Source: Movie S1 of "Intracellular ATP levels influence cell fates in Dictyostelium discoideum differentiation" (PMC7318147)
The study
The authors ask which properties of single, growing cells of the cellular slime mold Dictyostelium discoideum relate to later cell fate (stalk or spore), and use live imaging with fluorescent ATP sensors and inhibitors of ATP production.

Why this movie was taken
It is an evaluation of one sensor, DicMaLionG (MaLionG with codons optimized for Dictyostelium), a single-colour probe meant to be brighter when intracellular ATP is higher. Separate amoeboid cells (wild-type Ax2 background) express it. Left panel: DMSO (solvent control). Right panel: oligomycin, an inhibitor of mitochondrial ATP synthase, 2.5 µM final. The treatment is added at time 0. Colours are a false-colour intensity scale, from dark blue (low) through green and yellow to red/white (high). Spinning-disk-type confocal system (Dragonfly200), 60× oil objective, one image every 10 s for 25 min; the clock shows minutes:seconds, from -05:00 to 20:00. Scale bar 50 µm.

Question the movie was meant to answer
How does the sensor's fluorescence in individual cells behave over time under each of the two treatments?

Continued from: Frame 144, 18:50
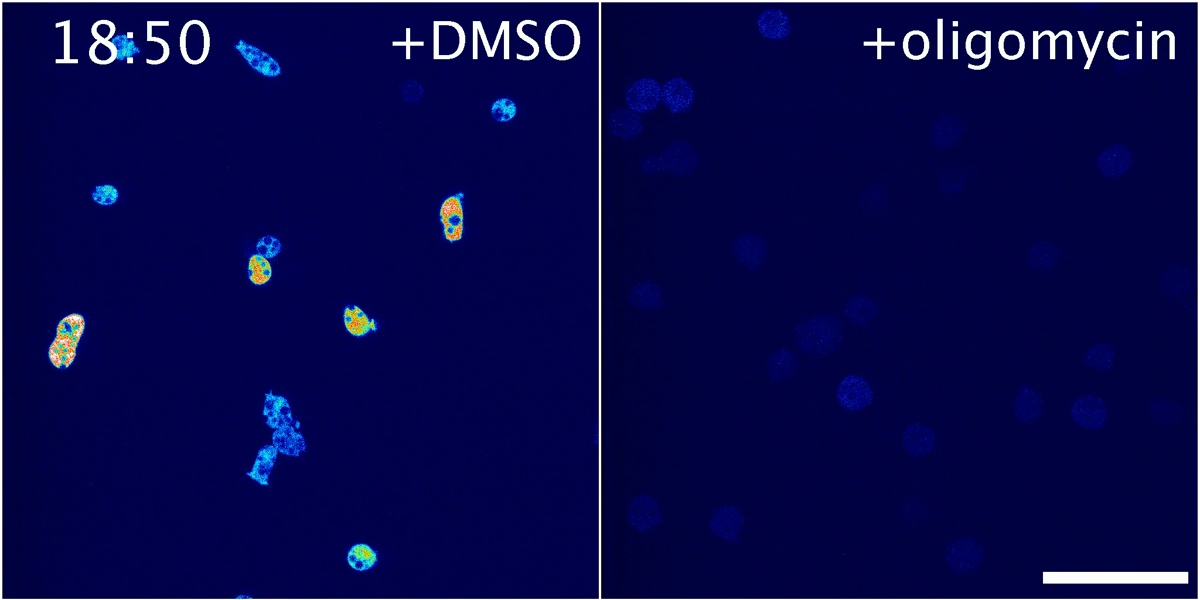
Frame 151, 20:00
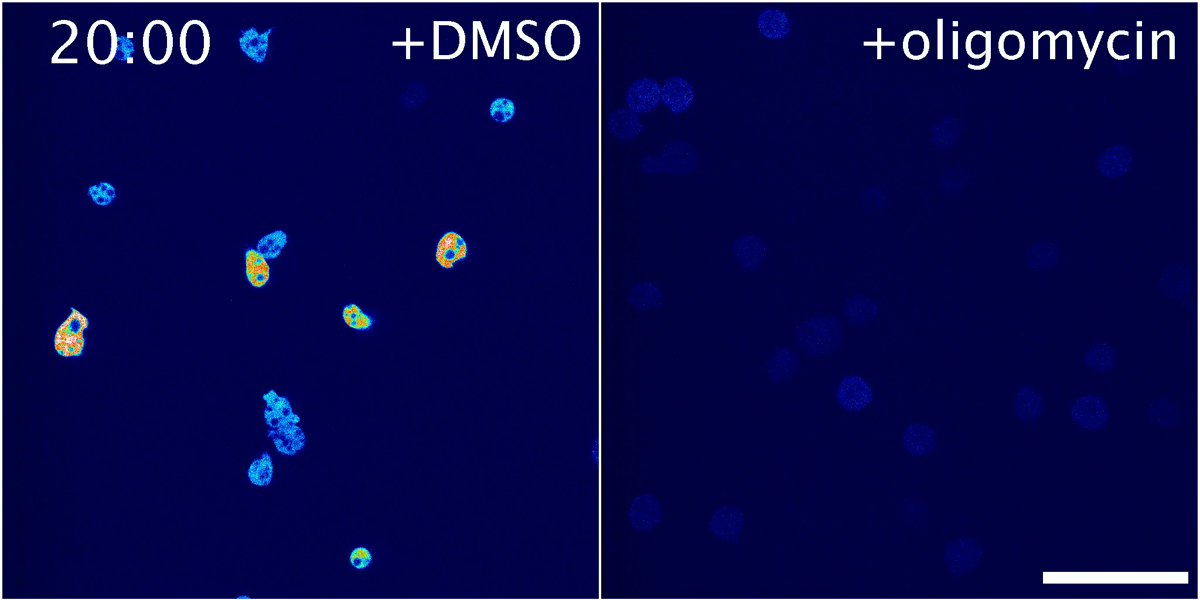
DMSO-treated amoebae keep converting ATP into movement without dimming, to the end of the recording. The bright upper-right cell shows a full crawling step: its lower end pushes out and fans wide by 19:40, then the opposite end draws in and the body rounds up about 11 µm along by 20:00, as actin-driven advance followed by myosin II contraction would produce. The bright right-central cell widens a necked process and fills it with cytoplasm from 19:40. The bright lower-left cell extends its usual front but hardly travels. The touching bright and dim cells both elongate, still at their own levels. One very faint DMSO cell shows that low signal alone cannot diagnose ATP depletion; the fall from each cell's own baseline can suggest it.

Oligomycin-treated cells remain dim, mostly round and in place some 16 minutes after the fall began. DicMaLionG thus reports a delayed, staggered and unrecovered loss, probably of ATP, though acidification is not excluded and the remaining ATP is unknown.

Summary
DicMaLionG fills the cytosol of separate amoebae and should brighten when it binds ATP, made mainly in mitochondria and spent on movement, ion pumping and biosynthesis. From –05:00 to 0, cells in both panels change shape and differ widely in signal, which probably partly reflects sensor amount. With DMSO, cells keep their signal to 20:00 while extending lobes, crawling increasingly and showing compartments that appear and vanish, probably contractile vacuoles or macropinosomes. Mitochondrial supply probably keeps pace with this spending.

With oligomycin, signal holds for nearly four minutes, perhaps while inhibition builds up or glycolysis and reserves cover the loss. Cells then fall steeply, each on its own schedule, reaching half their drop between about 04:50 and 07:00. Nearly all are dim by 06:20, and the last holdout falls steeply until about 07:50, then slowly. No clear recovery follows by 20:00. Treated cells, already compact before the fall, briefly become livelier during it and then stay in place with small points or lobes, as expected if too little ATP remains for sustained actomyosin-driven crawling.

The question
The movie answers the question clearly for fluorescence. DMSO cells keep or slightly raise their signal through 20:00. Oligomycin cells hold near or slightly above baseline at 02:30, fall at staggered times from about 04:00 to 08:00, then stay low. The frames at –00:10, 06:20, 12:30 and 20:00 show this best. DMSO cells stay bright under the same imaging, so bleaching, solvent or shape change alone explains the loss poorly.

It answers only partly whether the loss is ATP. The direction fits, and the study's companion movie with a ratiometric ATP sensor also shows a staggered fall under oligomycin but not DMSO. MaLion probes are reported to have low pH sensitivity (PMC9221525), which makes acidification less likely without excluding it. Without a ratio or calibration here, neither absolute ATP nor cell-to-cell ATP differences can be read.

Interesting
1. Cells fall at different times: the lower-central cell starts below the bright cell at the top, outlasts it by more than a minute and is brightest for several minutes, yet ends no brighter. By the end, cells that started brighter generally keep the higher residue. The residue thus fits ATP-free sensor scaling with sensor amount, while the timing needs another cause: reserves, glycolysis or oligomycin uptake may differ. The staggering is sure, the cause unknown. Test with a ratiometric ATP sensor, a pH sensor and glycolysis inhibitors.

2. Treated outlines grow quiet from about 03:00, before most of the signal falls, become a little livelier during the fall, then nearly freeze. One cell pushes a blunt lobe from 05:50 to about 07:30, after most of its signal has gone, and keeps it to 20:00. DMSO cells are also fairly still early but then move more. The sequence is fairly sure, the mechanism a guess: a bleb, or a pseudopod that cannot be retracted. Test by imaging actin and myosin II with ATP, then washing out the inhibitor if its effect proves reversible.

3. Nearly all DMSO cells, dim and bright, rise slightly in the first minute of recording, long before addition, and then mostly level off; the bright lower-left cell alone keeps climbing strongly. The shared rise is probably focus or illumination; the lower-left cell could be gaining ATP or sensor. The shared rise is sure, its cause unknown. Test with z-stacks and an ATP-insensitive reference protein.

